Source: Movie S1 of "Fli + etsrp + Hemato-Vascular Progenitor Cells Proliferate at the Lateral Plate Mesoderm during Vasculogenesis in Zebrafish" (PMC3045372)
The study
The authors examine the early stages of blood vessel formation in zebrafish embryos, following vascular precursor cells (angioblasts) with in situ hybridisation, transgenic reporters, and genetic and chemical treatments. They ask what controls the number and behaviour of these cells.

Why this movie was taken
It is the uninjected control, filmed for comparison with embryos injected with a morpholino against gridlock (grl/hey2), which are shown in a separate movie. A living Tg(fli1a:EGFP) embryo is filmed by fluorescence microscopy. Green is EGFP driven by the fli1a promoter, which marks vascular precursor cells and their relatives. There is a single panel, with no printed clock, labels or scale bar. The caption gives one image every 10 min from 15 to 21 hours post fertilization; the file has 72 frames, about twice what that would give, so the exact time per frame is unsure. The orientation of the embryo is not stated, and no structure is labelled.

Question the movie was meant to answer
How do the position, arrangement and amount of the EGFP-positive cells change, if at all, over this period in an uninjected embryo?

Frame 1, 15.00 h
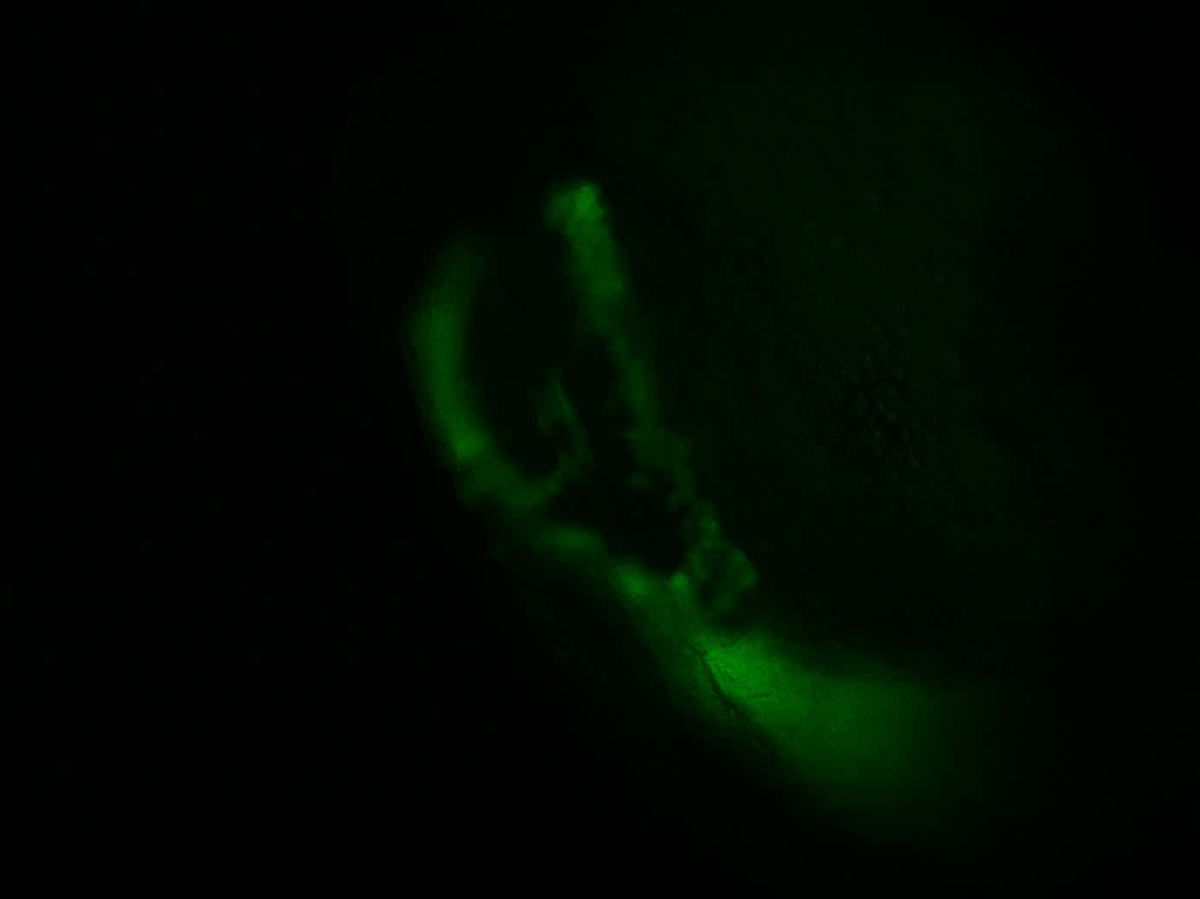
Vascular precursors, or angioblasts, are still organised here as separate populations, before vessels have formed. In zebrafish, angioblasts arise in the lateral plate mesoderm on both sides of the embryo, where transcription factors such as Etv2 commit them to the endothelial fate. From work on other embryos, trunk angioblasts then migrate to the midline beneath the notochord, where they gather into cords that become the dorsal aorta and cardinal vein, while anterior angioblasts build head vessels. The fli1a reporter marks these cells but also some relatives, including certain blood lineages and, later, cranial neural crest. This uninjected embryo sets the baseline for asking whether lowering Grl/Hey2 alters angioblast number or behaviour.

At this point, fli1a-positive cells form two long bands separated by a largely EGFP-negative territory, as expected of bilateral mesoderm. The bands approach each other and meet at a broad, brighter domain. Between them, one band gives off a thin inward strand, and the other breaks into a ragged, net-like string of cells, perhaps angioblasts already leaving for the midline. I cannot tell head from tail with confidence. The bright domain may hold more cells or stronger expression, but tissue overlap and out-of-focus light could also contribute, so brightness is not a cell count.

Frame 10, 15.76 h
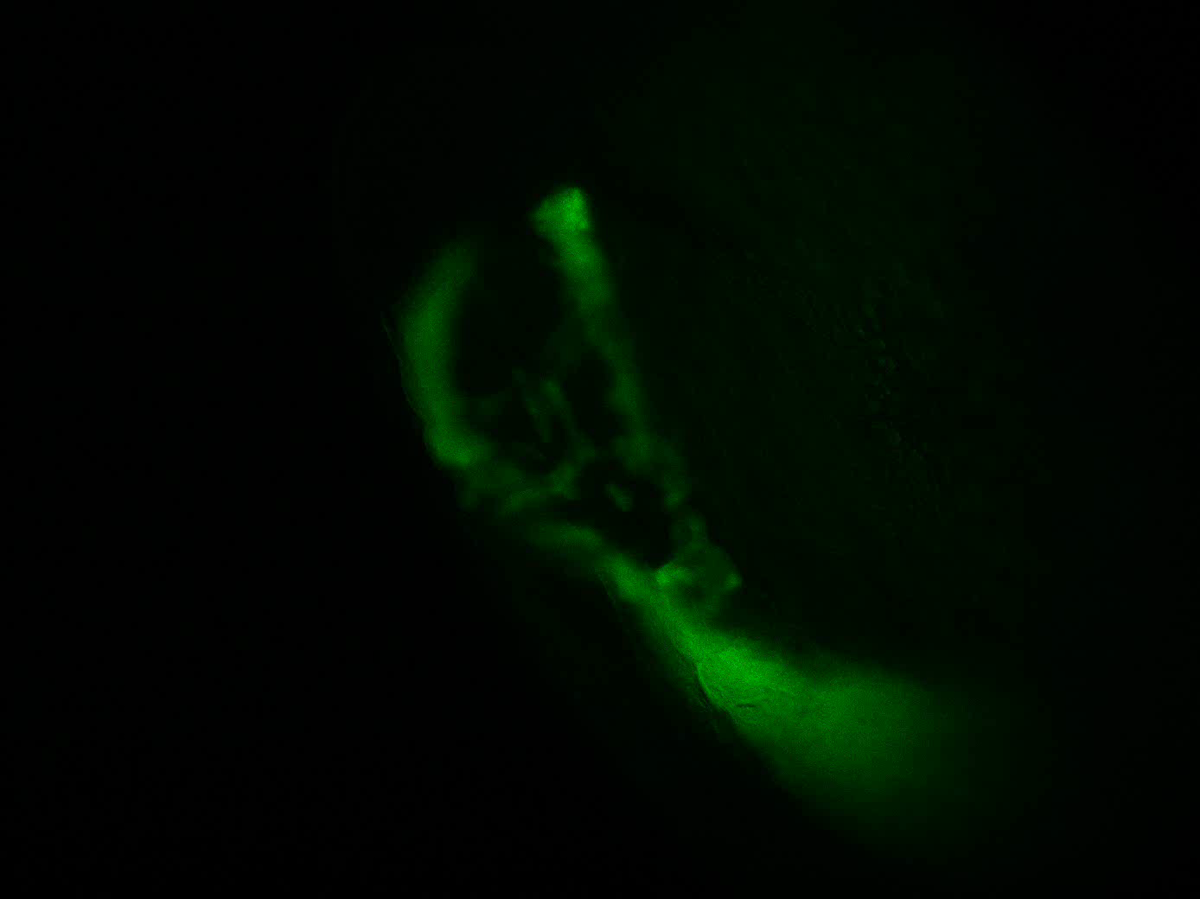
Angioblasts seem to be loosening from the bands and moving into the territory between them, as the early phase of medial migration would predict. Beside the net-like band, a small fli1a-positive cell or cluster, first barely distinct from its neighbours, becomes separate, elongates and brightens in the gap by 15.76 h. It shifts only slightly, so the band pulling away may contribute. Opposite it, the inward strand resolves into thin, elongated pieces, with faint signal now bridging back to its parent band. Such shapes suit cells crawling while keeping contact with one another.

Near the broad domain, the net-like cells stay in a ring around a dim centre, and their contact with the other band brightens. EGFP rises gradually across most of the pattern, probably because reporter accumulates in cells already committed, though new cells switching on or proliferating could add to it. The bands themselves keep their layout, so this is local remodelling, with no cord formed yet.

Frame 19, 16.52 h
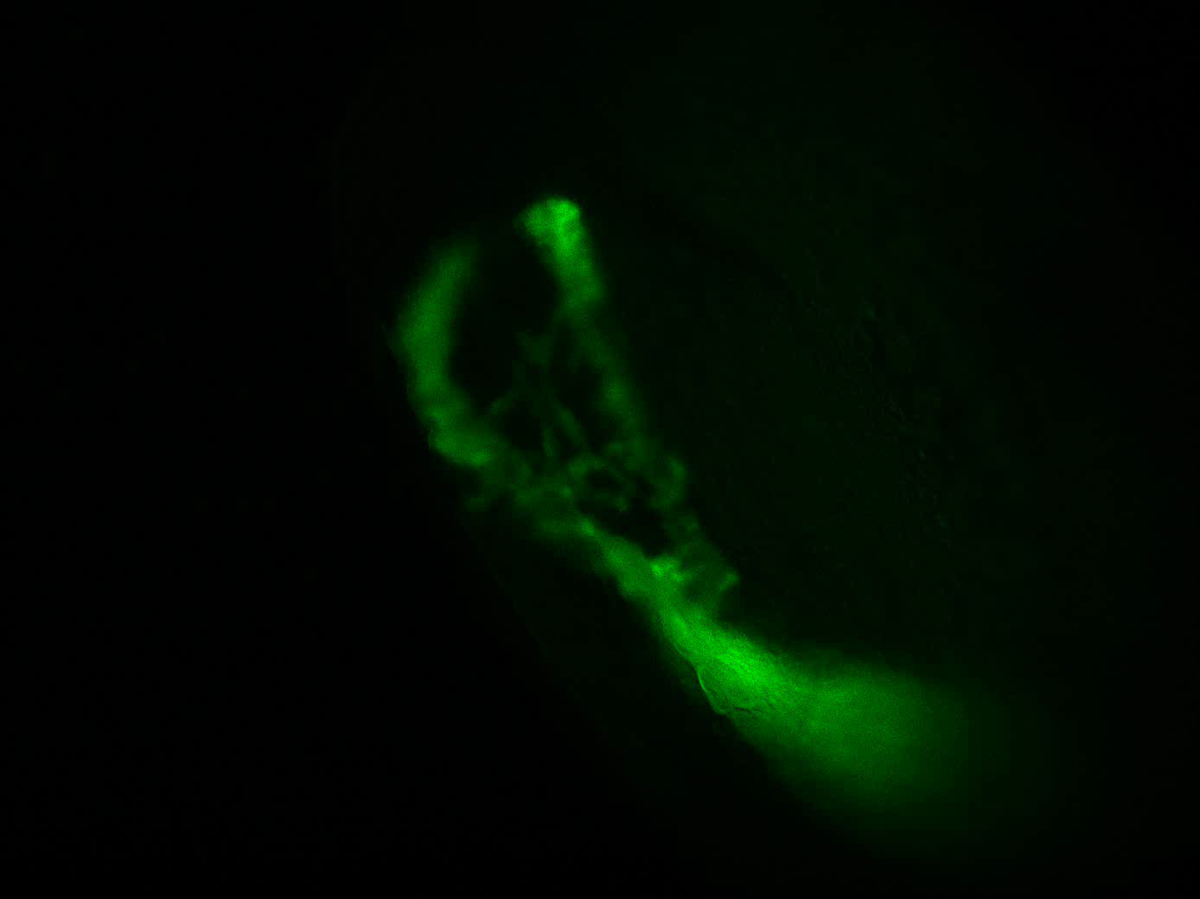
Angioblasts in the gap are now linking to one another, so scattered migrants are becoming a network that spans the two bands. The isolated cell or cluster stays compact until about 16.0 h, stretches out by 16.2 h, and by 16.52 h is part of small loops with neighbours from both sides. The inward strands have also lengthened and branched, with thin processes reaching toward each band. Probably, protrusive cells meet and stabilise their contacts through adhesion molecules such as VE-cadherin, as in other vascular networks, though overlap at different depths could mimic some joins.

The band carrying these strands also becomes more continuous toward the broad domain, where a dim stretch fills with EGFP; cells moving in or raising reporter expression could both do this. The two sides meet first there, while the field nearer the free ends stays wide open. In other embryos, trunk angioblasts reach the midline in a wave from head to tail (PMC8863375), and in the companion knockdown embryo, where faint segment boundaries mark the trunk, they also form a loose mesh before gathering. A trunk view, with the free ends toward the tail, is therefore more likely than a head view, but no landmark proves it here.

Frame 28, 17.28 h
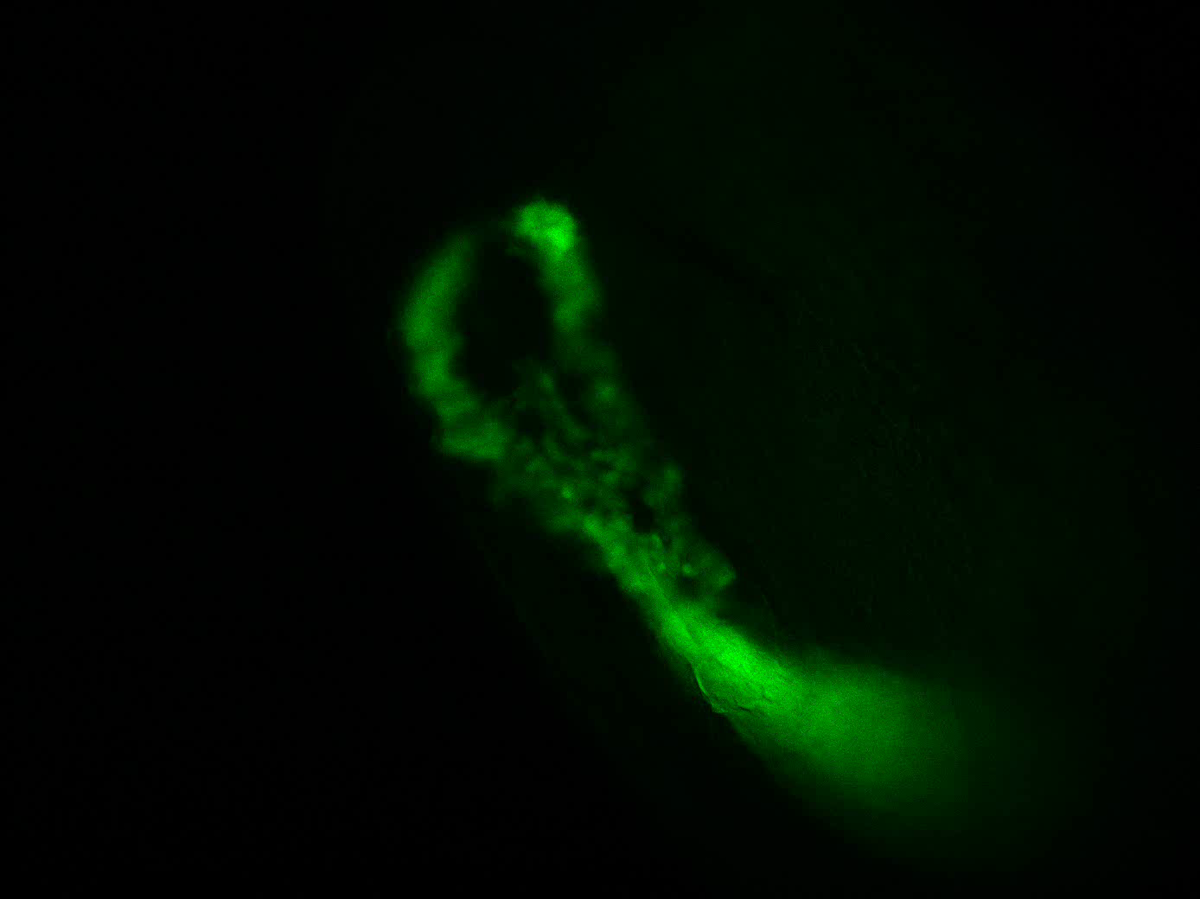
Angioblasts are now consolidating in the territory between the bands, so the open mesh becomes a denser cellular field. The gap toward the broad domain narrows as compact fli1a-positive cells appear within it, most clearly from about 17.0 h, and the formerly dim ring beside that domain fills with small cells. Continued inward migration is the likeliest cause, but division, new reporter expression or a focus shift could also contribute.

Farther from the broad domain, the slender strands shorten and thicken. Their bridge to one band persists until about 16.9 h, then fades, leaving a cleaner EGFP-negative oval. Some links I described as a spanning network were therefore transient, perhaps exploratory contacts or trailing processes withdrawn as cells gathered.

At the free end of the net-like band, cells round up into a brighter cluster that leans toward the opposite band without joining it. The opposite band meanwhile looks stepped, as a row of block-like groups of cells. Trunk angioblasts beneath successive somites could produce such a pattern, but the somites themselves are not visible and this is a guess.

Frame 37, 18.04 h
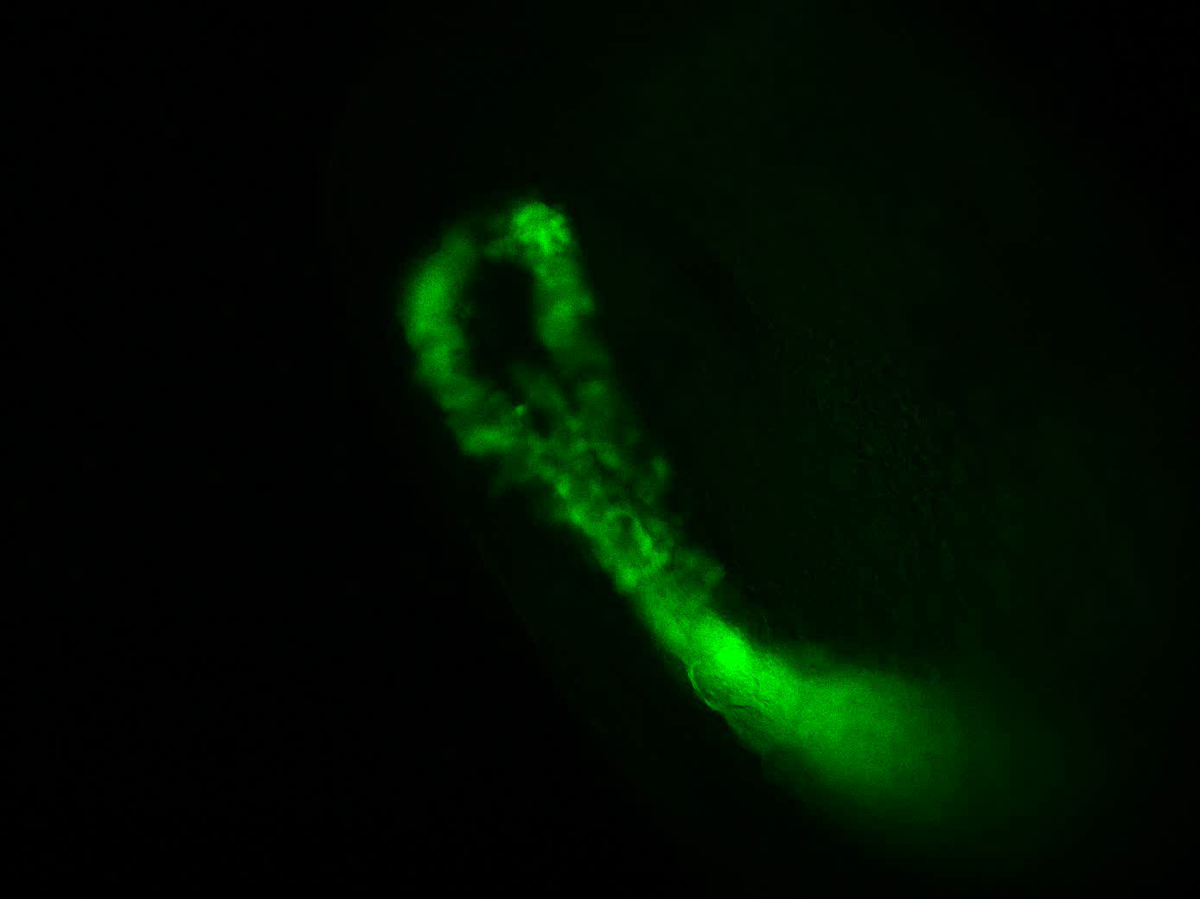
Angioblasts are now closing the pattern at both ends of the EGFP-negative oval. At the free end of the net-like band, the bright cluster loosens into distinct small cells and pushes a ragged extension toward the opposite band, still short at 17.5 h but almost touching it through weak signal by 18.04 h. Because the extension lengthens while the bands barely shift, protrusion or migration explains it better than tissue drift; a stable junction is not yet proven.

At the other end of the oval, the slender strands merge into a thicker, brighter mesh. Nearer the broad domain, the two sides have largely converged, and from about 17.8 h cells there outline a small loop around a dim centre. This could be an early vascular arrangement, but a lumen cannot be inferred.

Convergence has thus run from the broad domain toward the free ends, although those ends are also reaching for each other directly. Spread along the trunk from head to tail would fit, with the broad domain the more anterior part. Sharper focus may add to the brightening, so increased angioblast number remains unproven.

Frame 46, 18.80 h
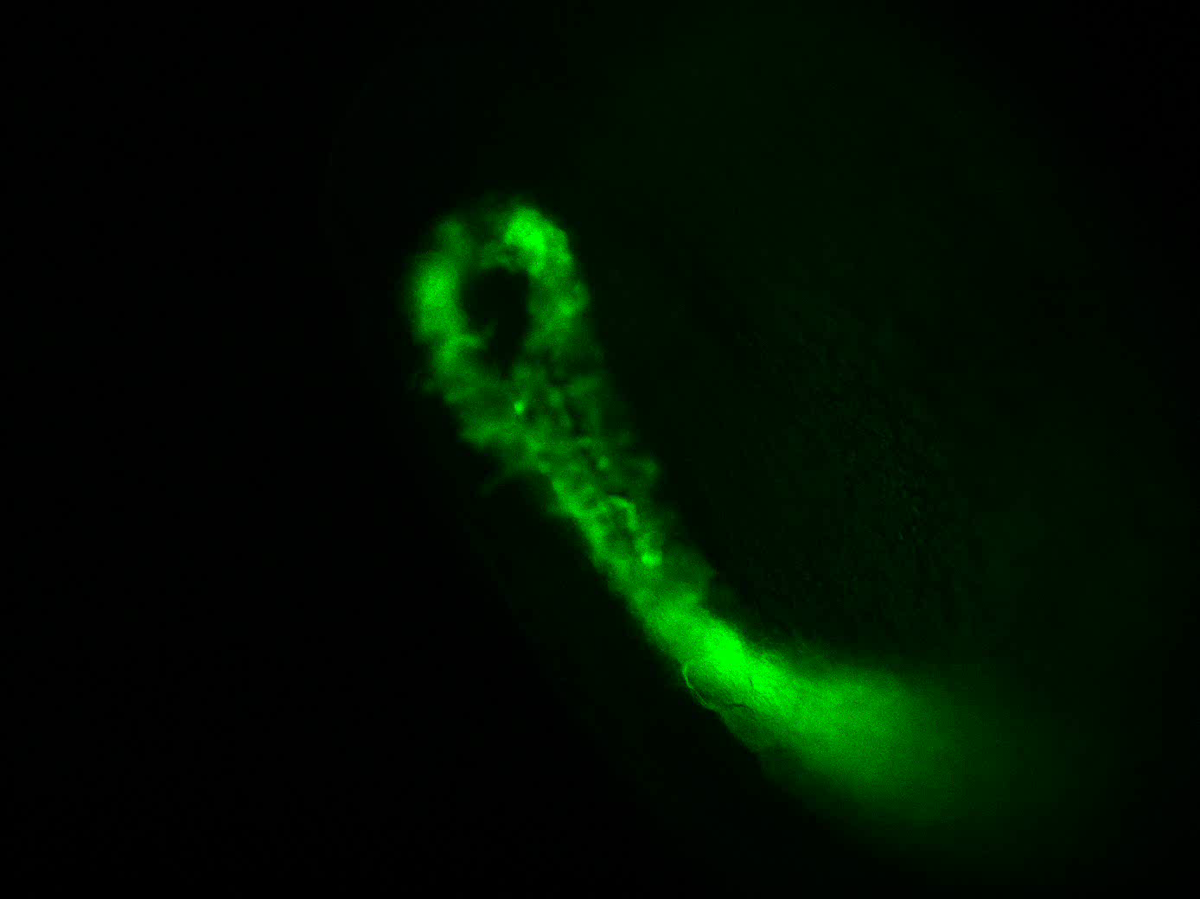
Angioblasts now turn the tentative contact at the free ends into a broader cellular bridge, enclosing the EGFP-negative oval. The link is a thin strand until about 18.3 h, then thickens and looks doubled by 18.4-18.55 h. By 18.80 h it is several strands wide, though still dimmer than the bands. This persistence favours a held contact, probably reinforced by cells following the first protrusions.

The oval also shrinks from its other end as mesh cells fill in, and the band opposite the bright cluster sends a curved spur inward from about 18.3 h. Faint signal inside the oval later lies close to a process from that band, perhaps a migrating cell or filopodium. Fine processes also project from that band's outer edge, so protrusion is not only medial.

Nearer the broad domain, the small loop persists with a sharper outline, making chance overlap less likely, although a lumen remains unproven. The clearest remodelling is in the mesh and at the free ends; the broad domain keeps its outline but is too blurred to show whether its cells also rearrange.

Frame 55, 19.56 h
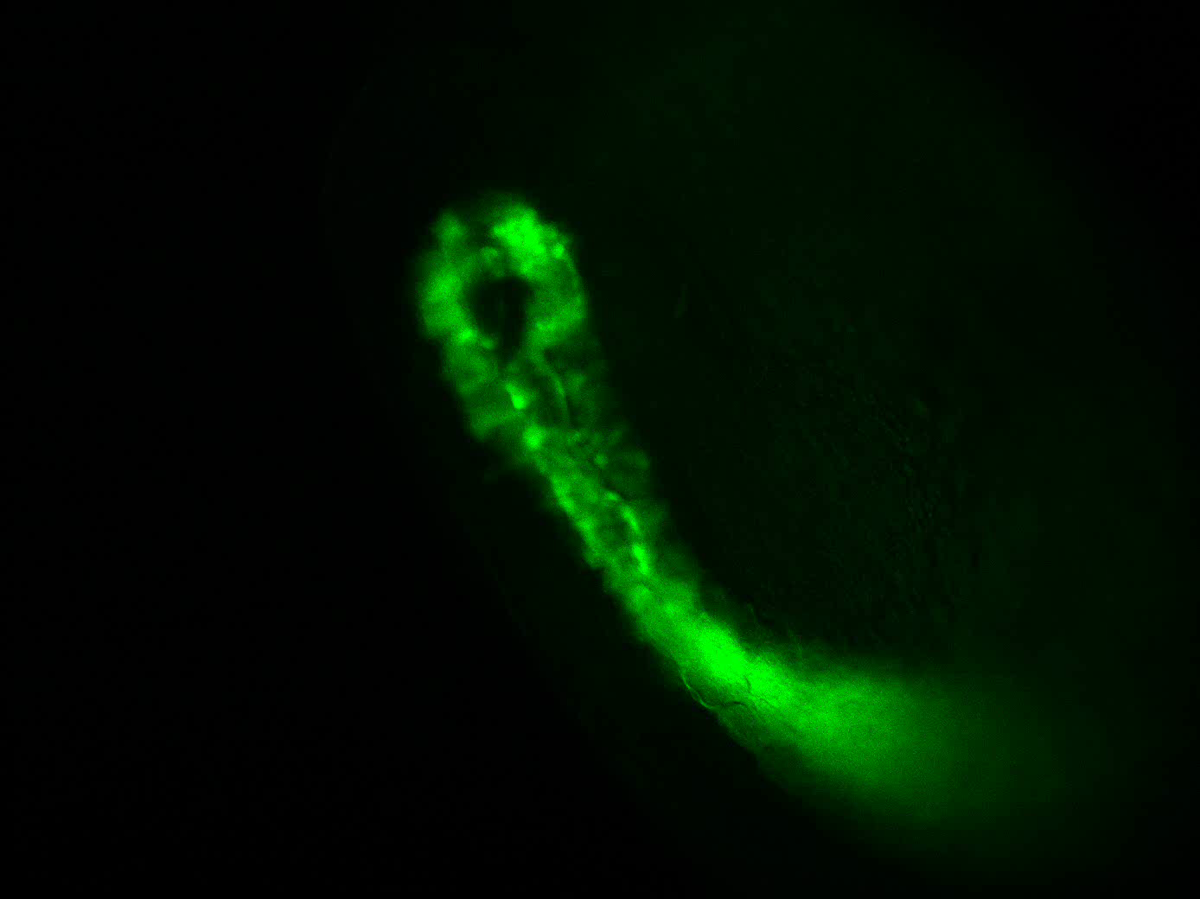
Angioblasts are now lining up along the embryo's long axis, so parts of the irregular mesh become cord-like. Just beyond the narrow end of the oval, small scattered cells give way by about 19.2 h to a slender, curved strand that persists and sharpens through 19.56 h. Opposite it, compact bright cells form a broken row. Nearer the broad domain, one side of the small loop strengthens into a continuous longitudinal strand from about 19.06 h, while its dim centre widens and narrows between frames. Angioblasts probably elongate and strengthen end-to-end contacts as they assemble vessel cords, although a focus shift could make some strands look newly formed; neither lumens nor vessel identities can be read here.

At the free ends, the bridge becomes a brighter, continuous arc around the oval, supporting a lasting connection. The process inside the oval is withdrawn or lost by about 18.97 h, but faint signal returns near the same band at 19.06 h and lies nearer the oval's centre by 19.56 h. Cells may therefore be probing the space repeatedly, or a faint cell may lie there at another depth. EGFP across the pattern continues to rise, so rearrangement is clear but a gain in cells is neither shown nor excluded.

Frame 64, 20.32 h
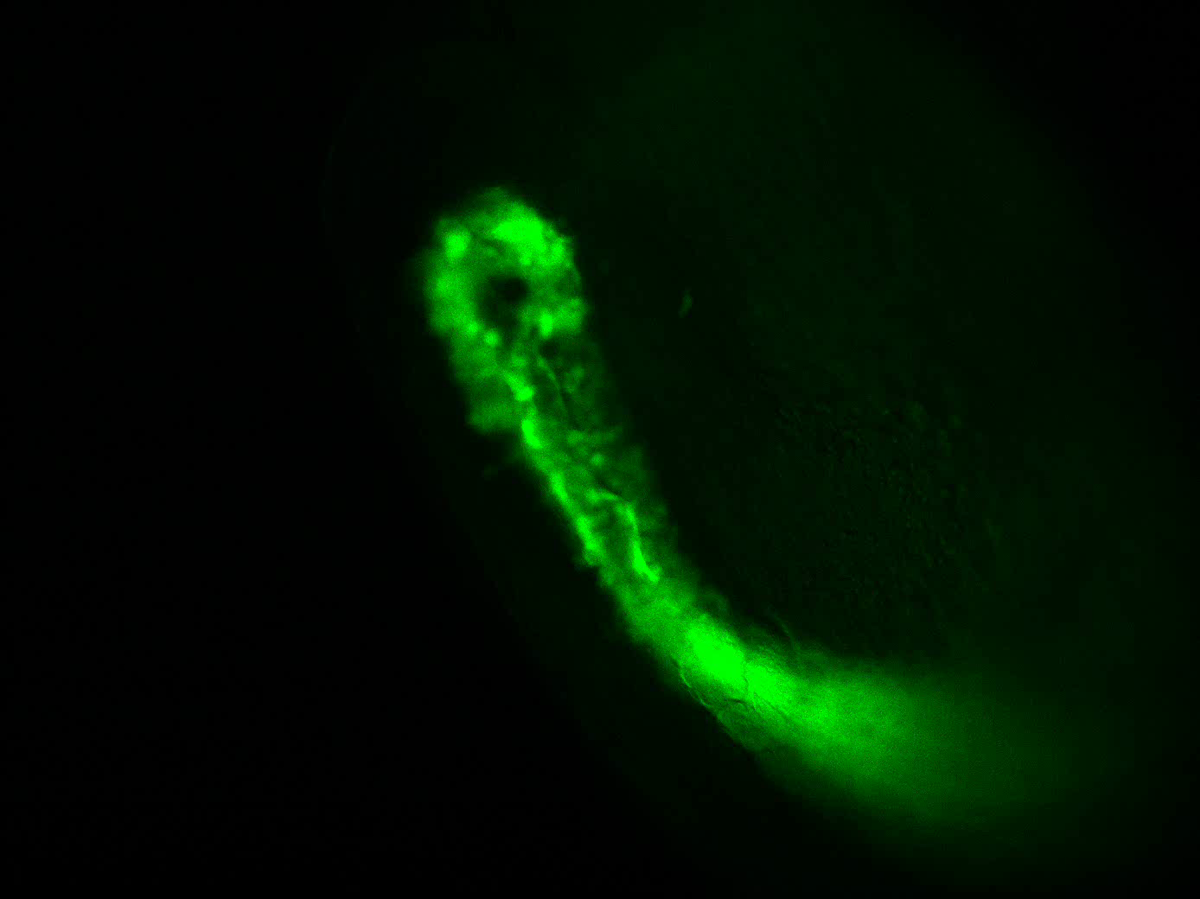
Angioblasts are now consolidating into two roughly parallel cords. The broken row of compact cells beyond the oval joins into a nearly continuous longitudinal strand, gradually from about 19.9 h and clearest by 20.24-20.32 h. The facing strand nearer the broad domain also sharpens, with a dim gap still between them. Probably the cells elongate and extend their shared junctions, as in other assembling vessels; the gap could be tissue between two vessels or, less likely, a lumen. The slender curved strand persists but does not thicken, so cord assembly is uneven.

Cells also fill the oval's narrow end, reducing it by 20.32 h to a small, round EGFP-negative centre, with distinct bright cells at its margin. The faint signal inside brightens to about 20.07 h before it can no longer be told from the closing margin. Inward crowding fits the earlier convergence, though blur from cells at other depths may contribute.

Away from the bands, a faint elongated spot sharpens from about 20.07 h but stays put; it may be a stray fli1a-positive cell or autofluorescence. The whole field, yolk included, brightens together around 20.0 h, so that step does not report new angioblasts.

